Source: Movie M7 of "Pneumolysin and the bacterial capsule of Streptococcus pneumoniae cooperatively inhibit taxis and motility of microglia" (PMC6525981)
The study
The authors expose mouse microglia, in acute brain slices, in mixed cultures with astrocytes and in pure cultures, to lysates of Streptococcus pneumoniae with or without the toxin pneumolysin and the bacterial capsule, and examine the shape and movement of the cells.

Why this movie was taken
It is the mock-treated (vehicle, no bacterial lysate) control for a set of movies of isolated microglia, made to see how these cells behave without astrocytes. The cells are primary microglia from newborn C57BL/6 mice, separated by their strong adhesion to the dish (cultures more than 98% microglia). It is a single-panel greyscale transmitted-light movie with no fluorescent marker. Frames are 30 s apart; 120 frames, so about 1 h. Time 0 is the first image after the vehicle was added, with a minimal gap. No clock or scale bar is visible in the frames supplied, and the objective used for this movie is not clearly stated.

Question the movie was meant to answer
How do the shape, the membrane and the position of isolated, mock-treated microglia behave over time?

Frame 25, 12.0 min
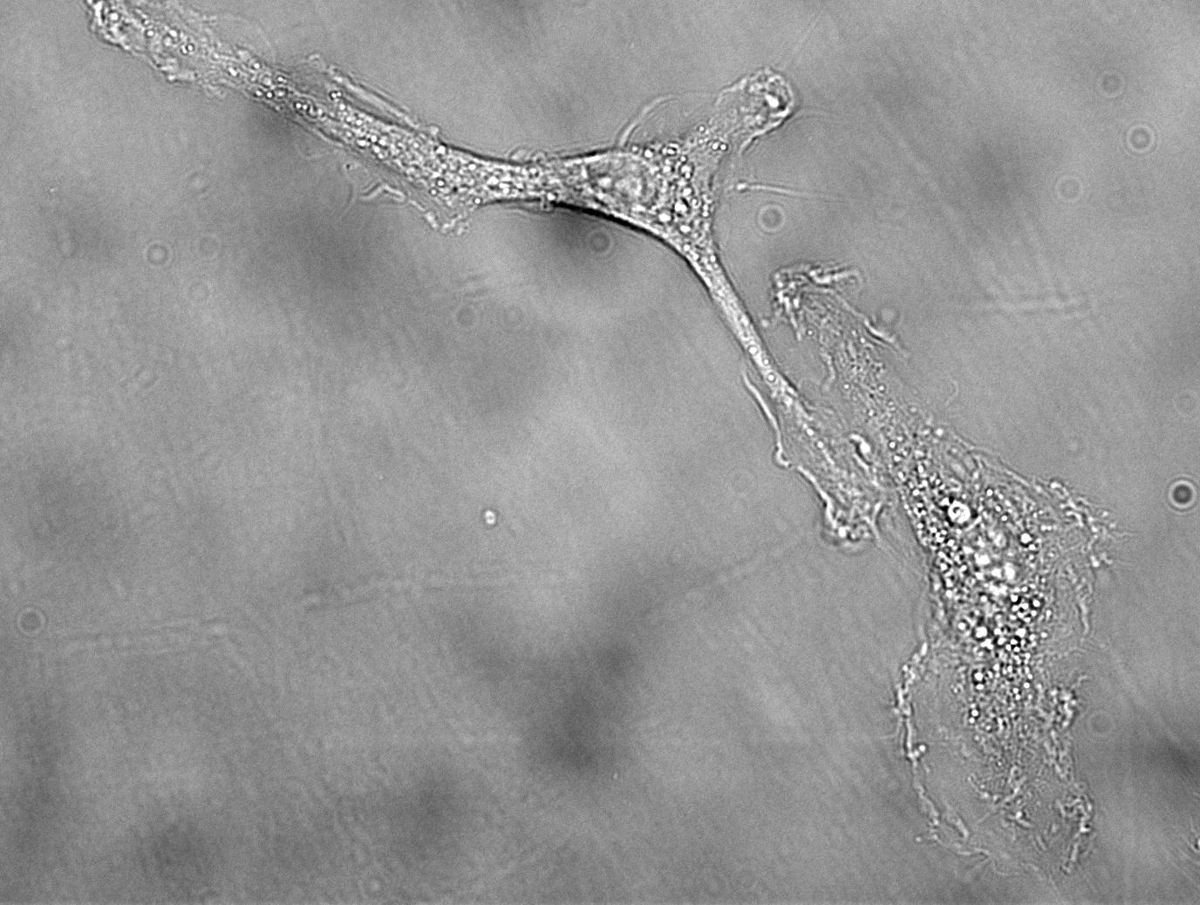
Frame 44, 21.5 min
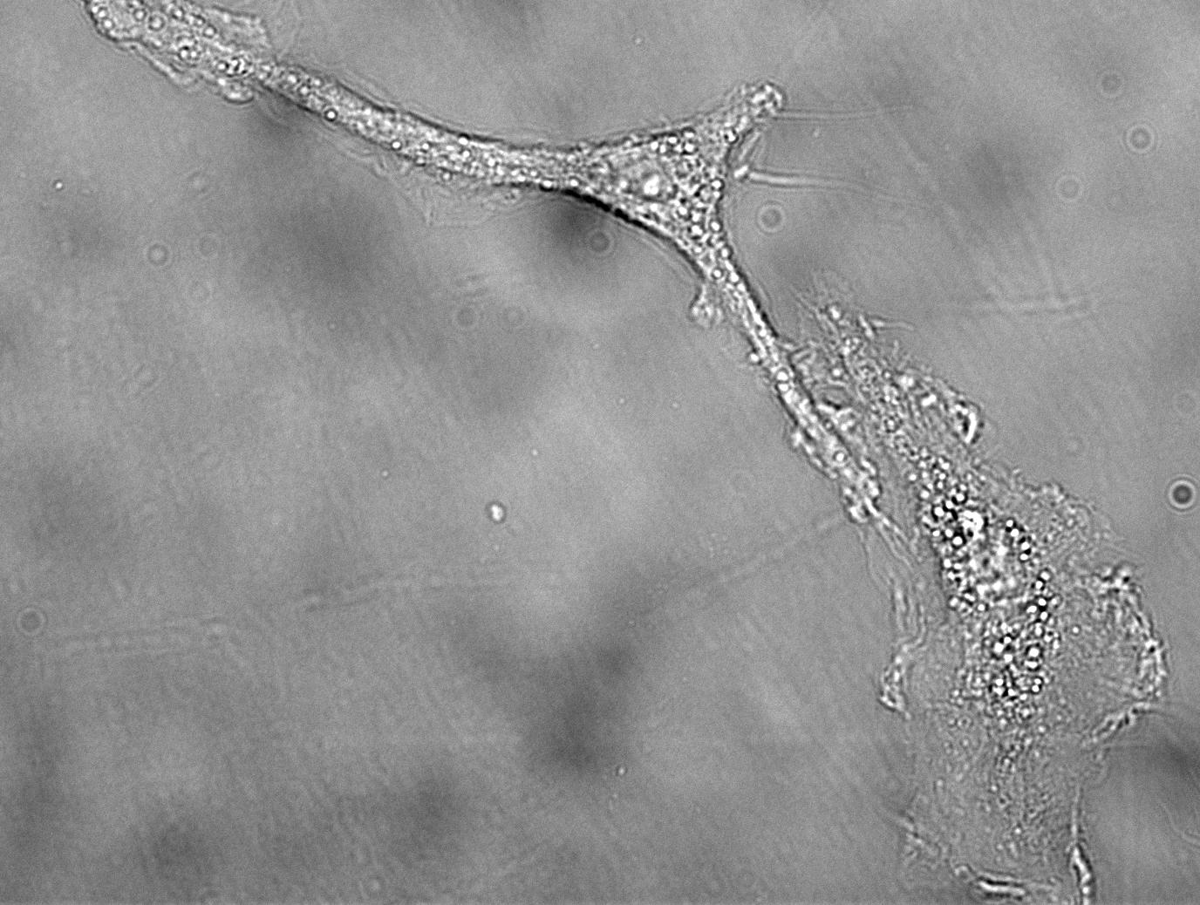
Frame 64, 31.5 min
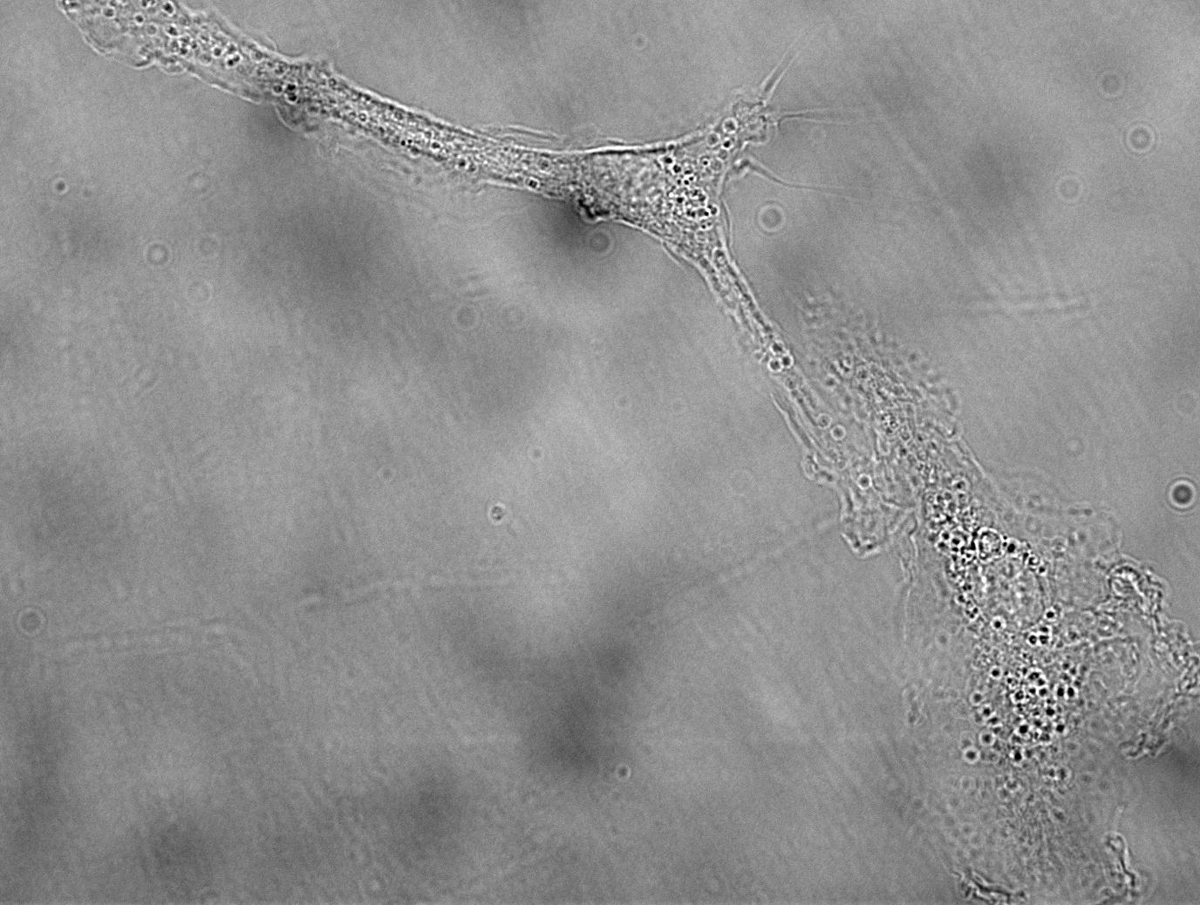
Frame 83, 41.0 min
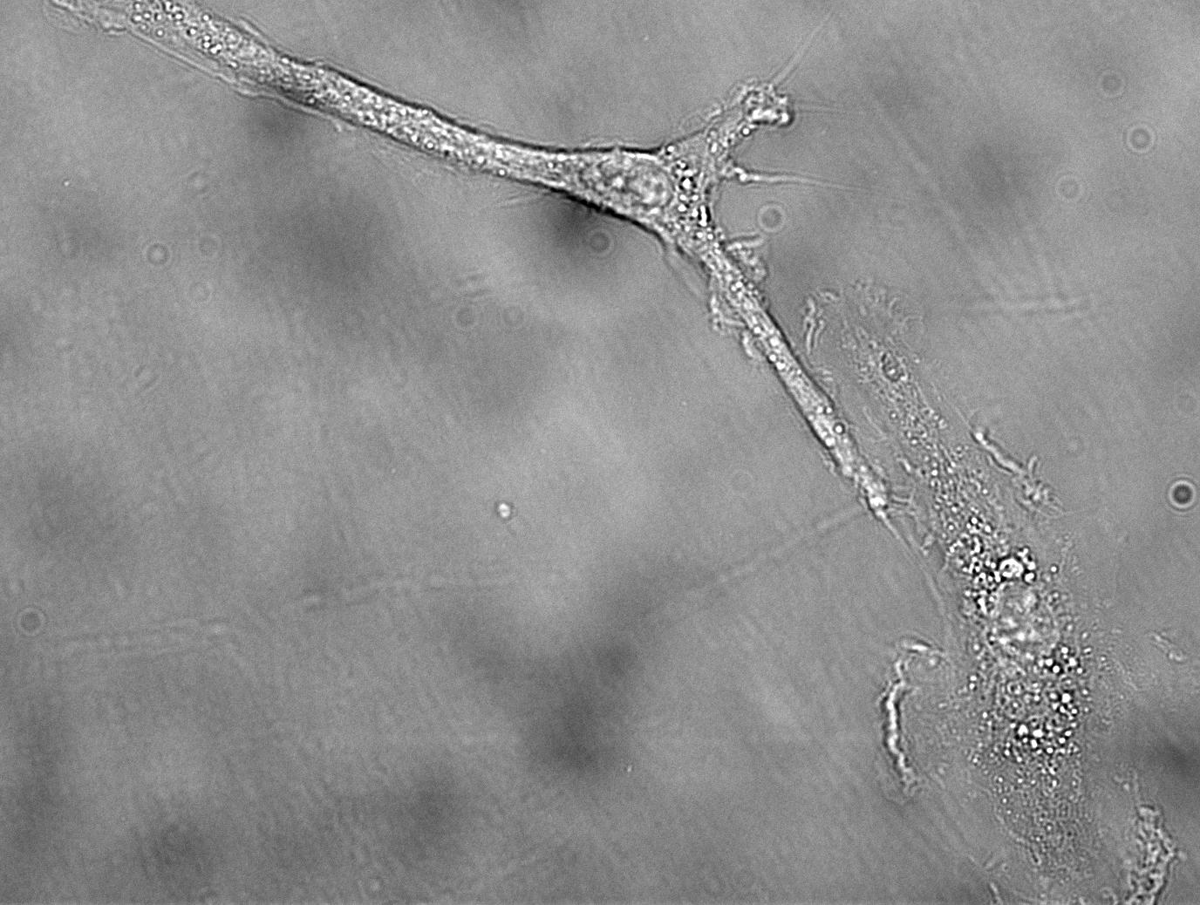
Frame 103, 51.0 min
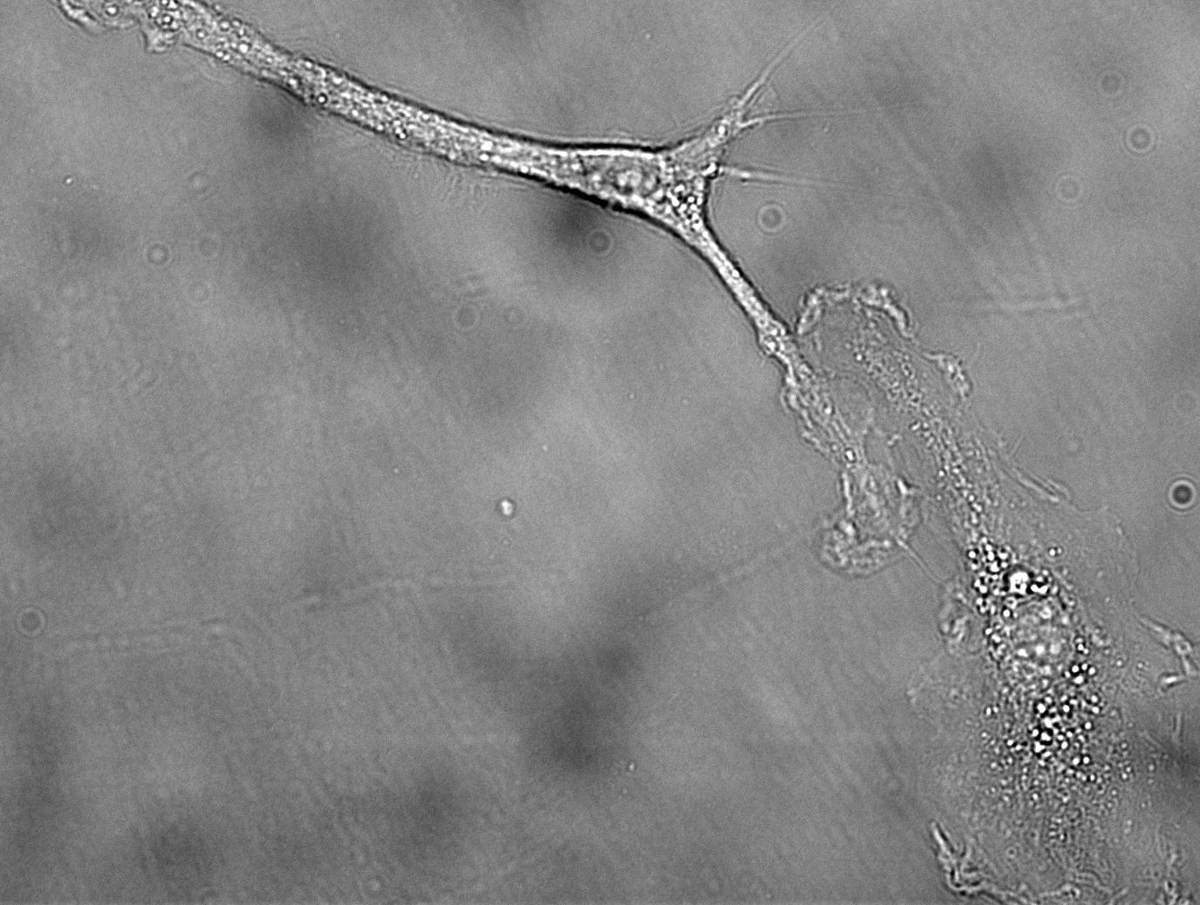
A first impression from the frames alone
Repeated base ruffles are followed by a spread tip, resembling waves travelling along a process. Seen: a veil near the base at 8.5 min is followed by ruffles farther down at 10 min and a fanned end at 11.5-12 min. A veil at 13.5-15 min is followed by ruffles near the tip at 17 min. Lobes on both sides at 27 min are followed by distal lobes at 28.5 min and a spread end at 30.5-31.5 min. Lobes at 42.5 min are followed by a tip fan at 45.5 min. The base is often smooth when the tip spreads. The notes call the base lobes transient ruffles and do not link them to the tip's lamella-rod cycle. Established knowledge: growth-cone-like actin waves travel along neurites of cultured neurons and are followed by tip growth. Inference: a similar wave may supply the microglial process tip. The end of the movie (57.5-59.5 min) fits less well, since the tip tapers while ruffles reappear midway.

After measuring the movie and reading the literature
Membrane flares on microglial arm, no clear wave
On one arm of one untreated microglial cell, thin sheets of membrane flare and fold back at several places, often base before tip early on but not consistently over the hour, and no flare could be followed travelling along the arm.

What could not be tested comes first: there is one mock movie of isolated microglia, one side of the process is hidden by another cell, and there is no actin or membrane marker. The claim below covers one process of one cell.

That process flares repeatedly. Veils and ruffles appear at its base, shaft and tip at the frames the first reader gave. They are plain by eye and framing is stable.

Does a base flare move outward and feed the tip? I straightened the process and measured its free edge in all 120 frames. Several results favour the first reader. In the first half hour base leads tip by 3 min (r=0.55). The four largest base flares are each followed by a tip flare after 3.5-4.5 min (untested, post hoc threshold). Lag grows with distance in frames 15-60, and the shaft between widens at some time in four of four sequences. The cell's other process also shows a base-first lag.

Over the whole movie the order fails. Of nine base flares, six were followed by a tip flare within 1.5-5 min and six were preceded by one, both at chance (p=0.24). No base-to-tip lag exceeds chance (p=0.19 to 0.86; rank p=0.62 to 0.84), though an injected wave was recovered. Two later sequences run inward (frames 67-78 and 101-120). I saw no lobe cross the shaft: lobes look like bars in the kymograph, and base and distal lobes coexist at frame 32 across a lower gap. One of the reader's two refutation tests is therefore met (no consistent lag); the other is not (the shaft does thicken).

The best account is local lamellipodia switching on and off (about 65%, inferred). A wave would need roughly 12-19 um/min on my estimated scale, against 2-3 um/min in neurons, but a fast trigger or an intermittent outward bias is not excluded.

The smooth base with a spread tip is measurable (r=-0.34 to -0.41), and persists after imperfect focus correction. It exceeds chance in two of four processes, is borderline in a third and absent in the fourth. Competition for membrane or actin is an untested cause.

The source paper already calls these 'multiple small wave-like ruffles'; Fig. 5a crops off most of this process. The nearest opened paper, PMC6705860, describes inward actin waves in crawling microglia. What remains new is at most a tentative alternation.

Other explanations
1. Outward growth-cone-like actin wave, about 10%. For: the first-half lag, 4 of 4 largest base events, and shaft widening. Against: whole-movie timing at chance; inward sequences; no visible transit; the implied roughly 12-19 um/min on my scale (inferred) exceeds the 2-3 um/min of neuronal waves.
2. Fast hidden signal or pressure pulse triggering lobes in turn, about 10%. For: the same first-half lags. Against: not sustained; no marker to test it.
3. Competition for membrane, actin or Rac, so base and tip alternate, about 12%. For: r=-0.34 to -0.41 here, and M10. Against: absent in M7 left, borderline in M8, post hoc, no correction for multiple tests. It could by itself create base-then-tip delays.
4. Focus or segmentation artefact, about 3%. Lobes are plain by eye, but focus steps, dimming and a masked dust column at 315-335 px limit the numbers, and no clean focus measure was obtained.

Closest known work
Nearest opened: PMC6705860 (passages). Crawling microglia have 6 s peripheral ruffles and dorsal actin waves of about 2 min period travelling from the leading edge to the core at about 2.5 um/min. Same: ruffling microglia. Differs: inward travel, crawling cells, no base-tip comparison along a long process in the passages read. The 6 s ruffles would be undersampled at 30 s.
PMC4805541 (passages opened): neuronal actin waves, nearly always outward, 2-3 um/min, widening the shaft. Same: flared shape, shaft widening. Differs: they visibly travel.
PMC5741660 (passages opened): neuronal waves of 2-3 um/min, with tip retraction and enlargement on arrival. Differs: true transit.
PMC3914813 (abstract only): transient lamellipodia appear and retract in all directions. PMC5372798 (abstract only): neuronal wave intervals scale with neurite width.
Left as new: at most a tentative base-tip alternation in one mock process.

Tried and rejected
Centroid tracking of connected lobes merged separate lobes and gave meaningless slopes, so no per-lobe speed exists. Soma skew as focus measure failed. A base-polarity measure was confounded by dimming and shaft thinning and used only as a covariate. Axis brightness kymograph was dominated by focus and thinning.
Tests the claim needs but not run: a second mock cell (none available); upper-side lobes (hidden); actin or membrane marker (none); per-lobe displacement on straightened frames; significance of the inward lag in frames 61-120 and of the 4 of 4 subset; process kymographs for M9 and M11.

